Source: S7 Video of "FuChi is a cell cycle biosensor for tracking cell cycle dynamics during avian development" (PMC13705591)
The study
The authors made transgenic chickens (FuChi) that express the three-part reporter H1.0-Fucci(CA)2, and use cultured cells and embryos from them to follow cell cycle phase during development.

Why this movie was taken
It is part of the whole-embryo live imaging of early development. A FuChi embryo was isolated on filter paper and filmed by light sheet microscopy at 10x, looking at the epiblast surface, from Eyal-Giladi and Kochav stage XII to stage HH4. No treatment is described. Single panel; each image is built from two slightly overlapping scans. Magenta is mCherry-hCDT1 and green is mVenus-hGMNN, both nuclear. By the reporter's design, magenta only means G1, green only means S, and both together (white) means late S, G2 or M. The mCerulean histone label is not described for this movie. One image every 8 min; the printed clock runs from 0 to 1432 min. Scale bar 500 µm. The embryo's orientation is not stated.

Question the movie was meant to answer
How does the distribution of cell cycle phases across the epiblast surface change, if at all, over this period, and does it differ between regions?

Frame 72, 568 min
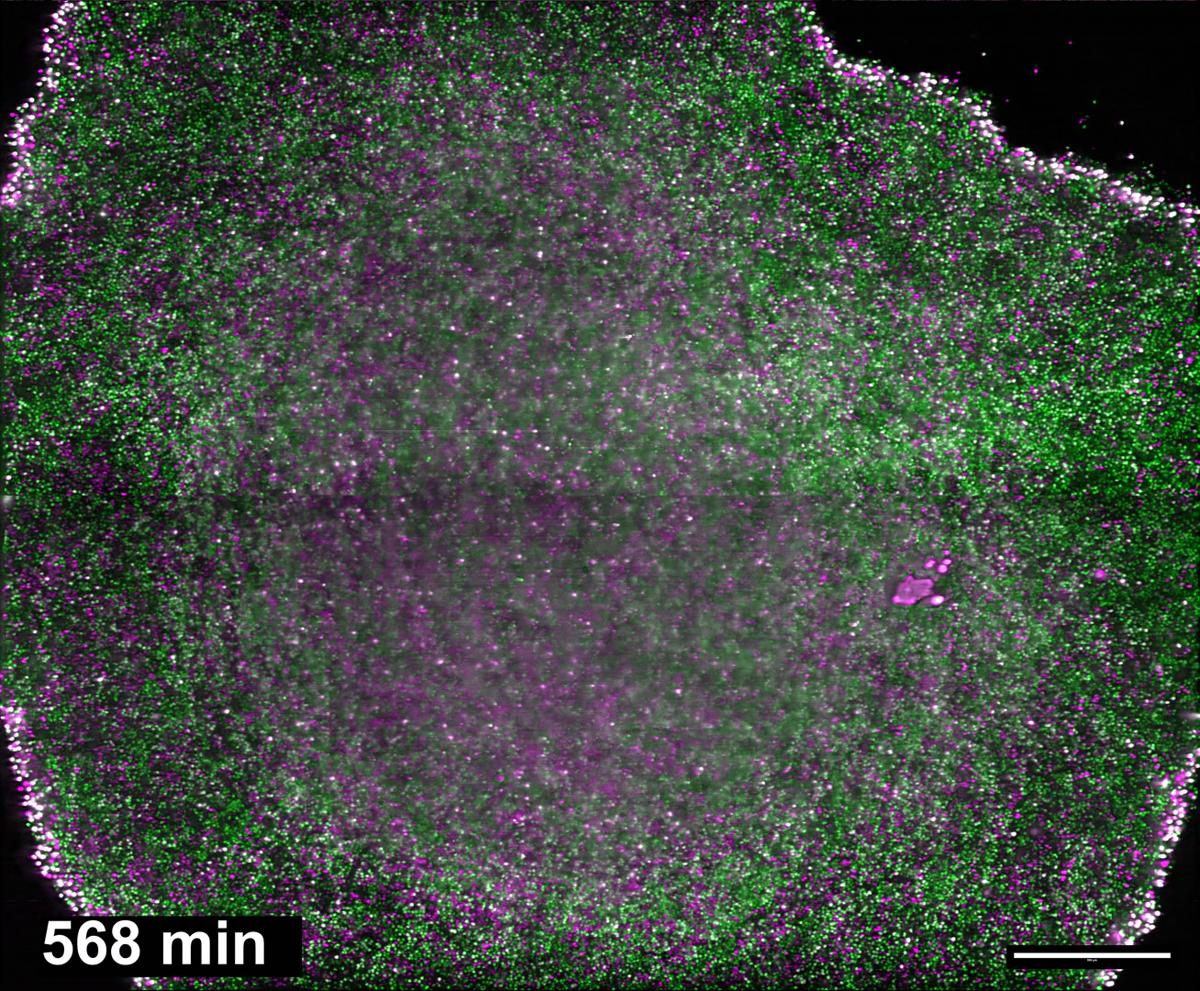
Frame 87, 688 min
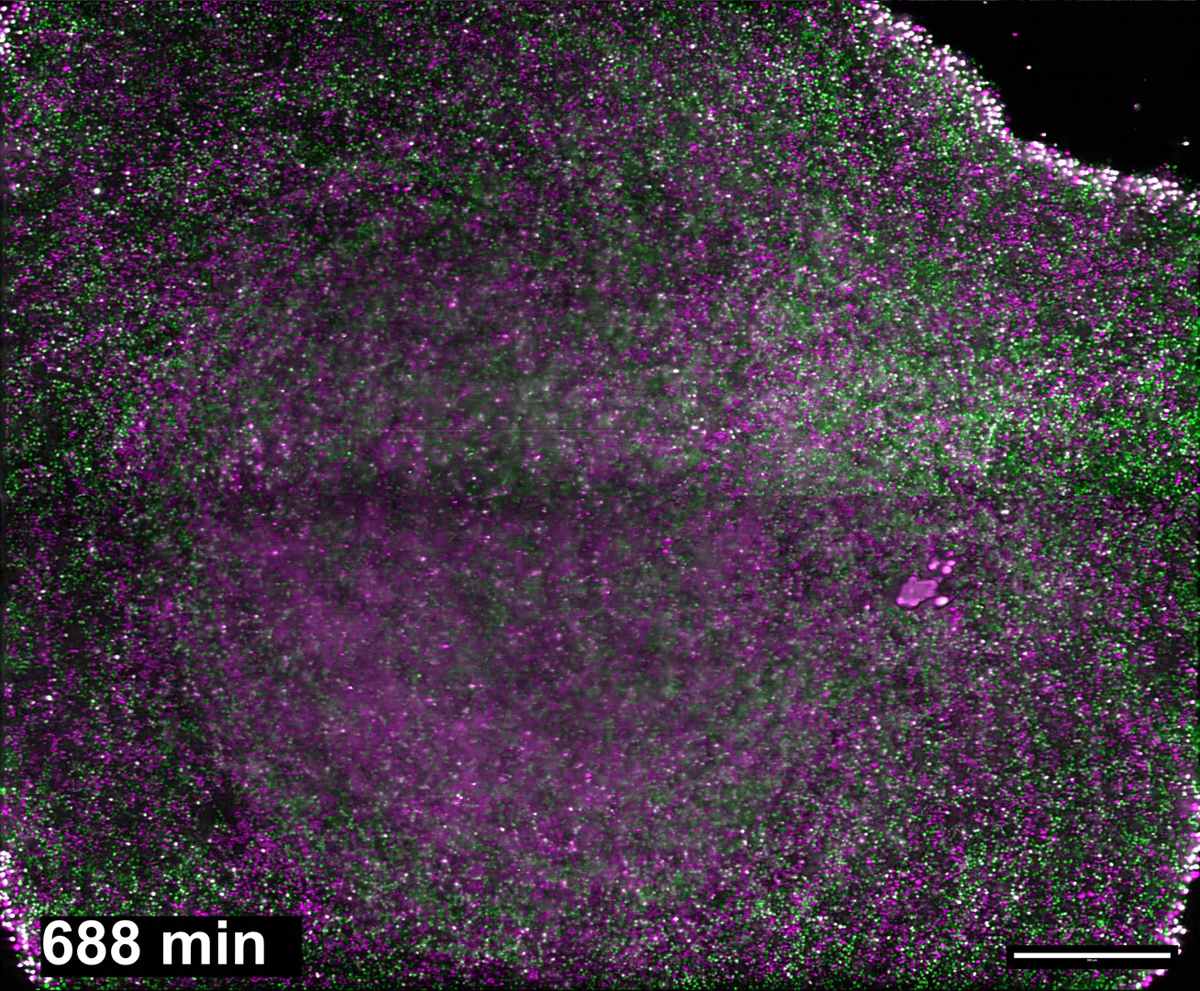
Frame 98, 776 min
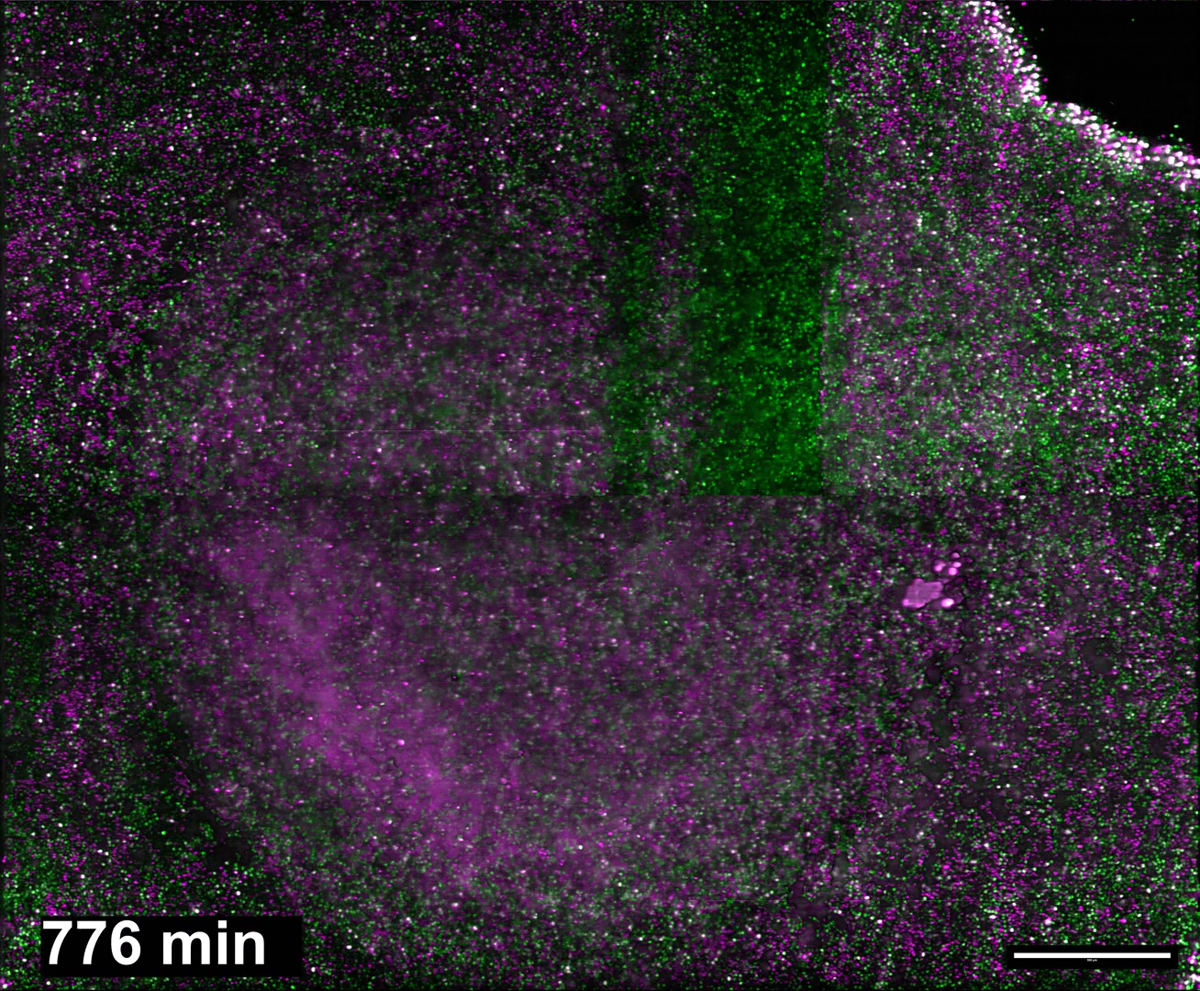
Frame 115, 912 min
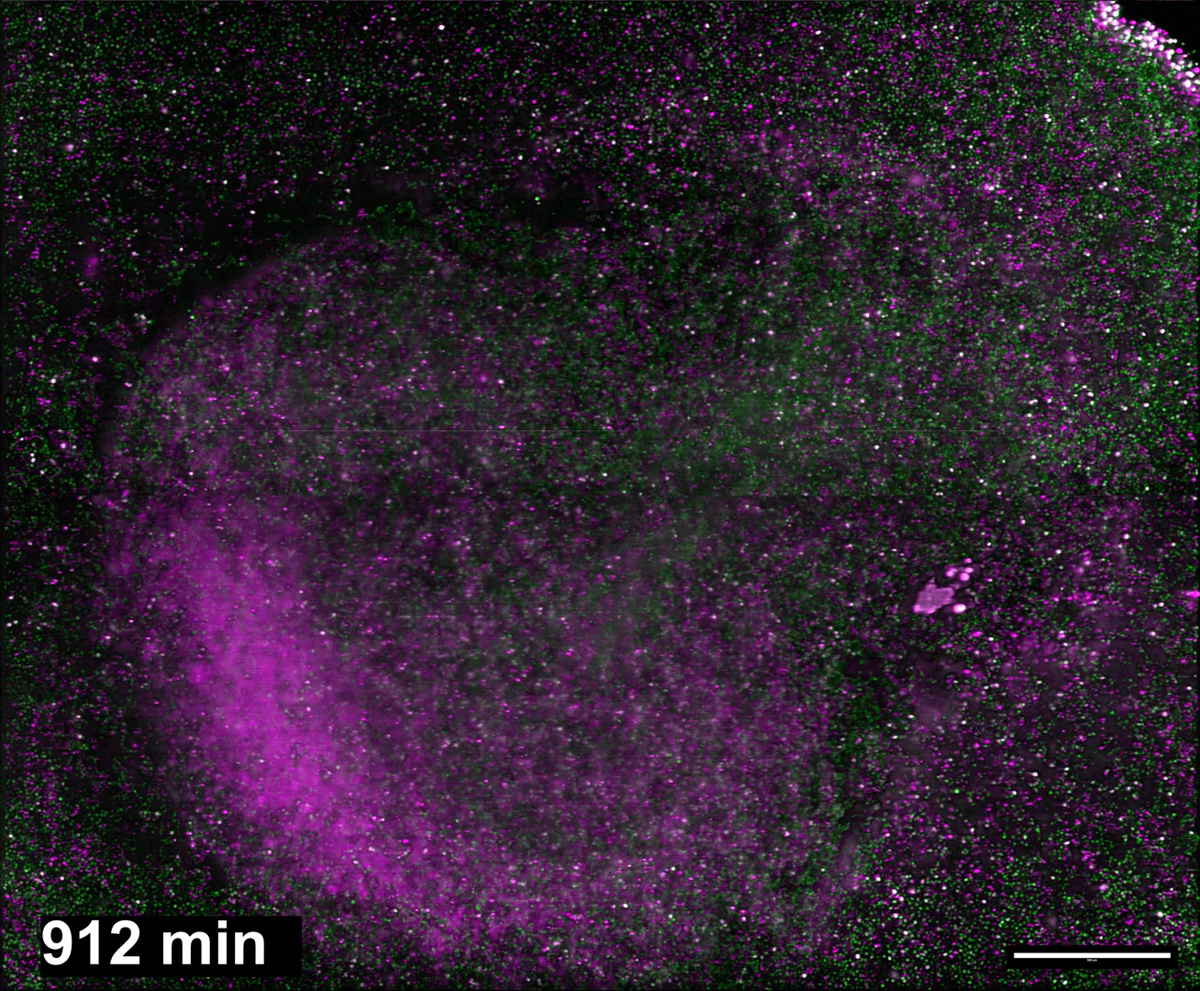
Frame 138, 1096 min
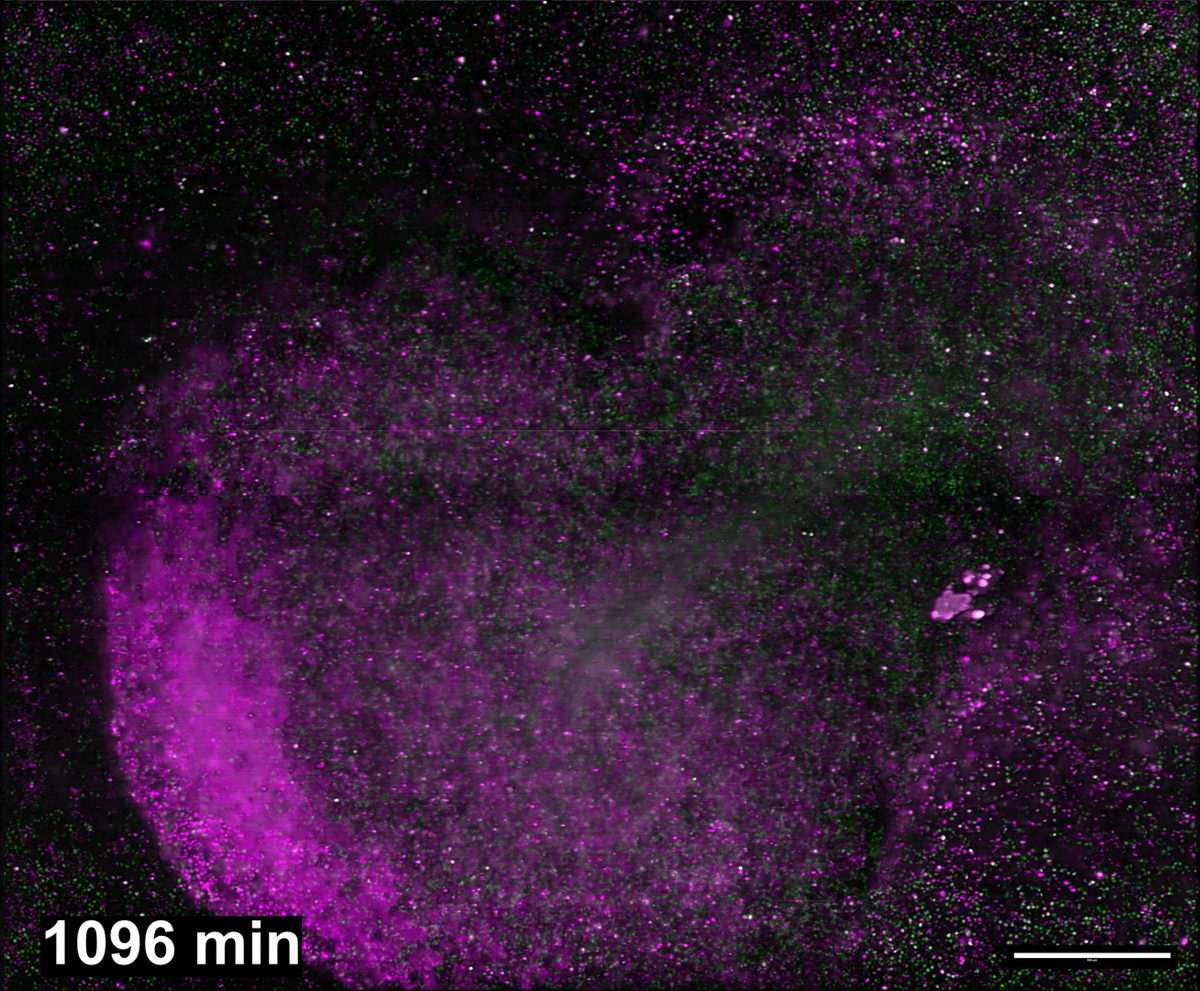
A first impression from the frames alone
An S-rich streak base lies between G1-rich lateral territories. Frames: the posterior flank joins the second G1 rise weakly; by 1096 min over half its nuclei are hGMNN-only. An arc of conspicuous hCDT1-only nuclei lies lateral to it on one side from about 936 min, and hCDT1-rich nuclei also appear beyond the border on the other side. Inference: the flank may keep a short G1 while tissue beside it slows, possibly helping cells rearrange where they converge. The second lateral territory has not been counted, and flow may bring cells of different history together.

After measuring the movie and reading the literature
S-phase-rich streak base, G1-richer sides
Late in this one chick embryo movie the posterior streak base has fewer G1 nuclei and more S-phase nuclei than tissue on both sides, much as the authors describe for the streak and the outer tissue, but my test of whether the sides lie outside the embryo proper was not decisive.

First, what was tested and failed: I could not show that the G1-rich sides are extraembryonic while the S-rich streak base is embryonic. A border traced on the strongest stretching ridge put only 20% of base nuclei inside, and G1 changed gradually across it. Earlier flow shows two concentric ridges, the base coming mostly from between them and the sides lying along or near the outer one, so the answer depends on which ridge is the border. Single-cell G1 lengths and depth were not measurable.

What is seen, in one embryo: at 1096 min, G1-only nuclei were 170 of 434 in the upper arc, 114 of 493 at the streak base and 150 of 347 on the lower side; S-only nuclei were 313 of 493 at the base. The order is the same at frames 132 and 144 and over three class limits. Amplitude matching keeps it. Keeping only sharper nuclei keeps it at 1096 min but nearly removes the upper difference at frame 128. Random band placement matched the contrast in 0.5% of cases, optimistic because the bands were drawn after looking.

The history differs from the first reading. Tissue followed backwards had equal G1 at 568 min (28-30%); all three patches rose, the base to 36%, the sides to 40-41%. Only from about 1000 min is the base clearly lower, and by 1240 min the upper arc is again close to it. So the base did take part in the second G1 rise, and frame 72 is too early a start.

The favoured account, at about even odds, remains the embryonic/extraembryonic difference. S4 Video shows a green streak and area pellucida between G1-rich borders, and the paper states this for HH4. A review says the cycle later lengthens at the opaca/pellucida boundary. Against it stand the border test and the gradual profile. Deep G1 cells, visible under the epiblast in S6B, probably inflate lateral values; base nuclei are dim and the green channel fades. A difference within one territory, or loss of G1 cells by ingression, is not excluded.

Nothing here tests whether slow neighbours aid convergence, and published p21 work, as reviewed, argues that reduced division need not block the streak. Main Figures 4 and 7 were unavailable. What is new beyond the paper is small: two-sided counts and a late onset in one embryo. Next: an independently marked border, depth-resolved counts and tracked G1 lengths in several embryos.

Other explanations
(a) Layer mixing, about 25% as main cause, likely a contributor: blurred deep G1 cells counted laterally. For: large blurred magenta objects, G1 cells below the epiblast in S6B, shrinkage under sharp-only selection. Against: contrast survives sharp and amplitude matching at 1096 min. Needs z-sections, not available.
(b) Difference within one tissue or a posterior marginal territory (base enters S earlier, or G1 cells leave by ingression), about 15%: fits the automatic border, which puts most of base and sides on the same side. Needs single-cell tracks; not done.
(c) First reader's version, flank-specific short G1 with slowed neighbours aiding convergence, about 5%: phase fractions do not give G1 length, and no perturbation or neighbour-exchange data. Shared second G1 rise speaks against a base that skips it.
(d) Detection or fading artefact, about 5%: stable over three limits; sides lie in different scan tiles.
(e) Flow mixing cells of different history: the base comes from a long crescent, but G1 fractions were equal (0.28-0.30) at 568 min. A contributor at most.

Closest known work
PMC13705591 (opened) is nearest: S-rich streak and G1-rich extraembryonic tissue at HH4. New here only: two-sided counts beside the base, and the late onset, in one embryo. PMC7511600 (opened, review): cycle about 6 h and uniform early, later increasing at the area opaca/area pellucida boundary (citing Cui 2005); reviews division-linked intercalation, aphidicolin blocking flows, and p21 overexpression that did not stop streak formation. No phase reporter; primary papers not opened. PMC11785533 (opened, passages): nothing on phase beside the streak. PMC7033729, PMC4029171, PMC3394114: abstracts only.

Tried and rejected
Rejected by measurement: contrast present from 568 min; absent second G1 rise at the base; one-sided pattern; pure threshold effect. Run and not in favour of my reading: automatic border, then flow from frame 3, which showed two ridges and left the choice open. Not run: single-cell tracking (nuclei about 5 px, 8 min steps), depth sections. Five literature searches found no phase-resolved bands beside the streak base.

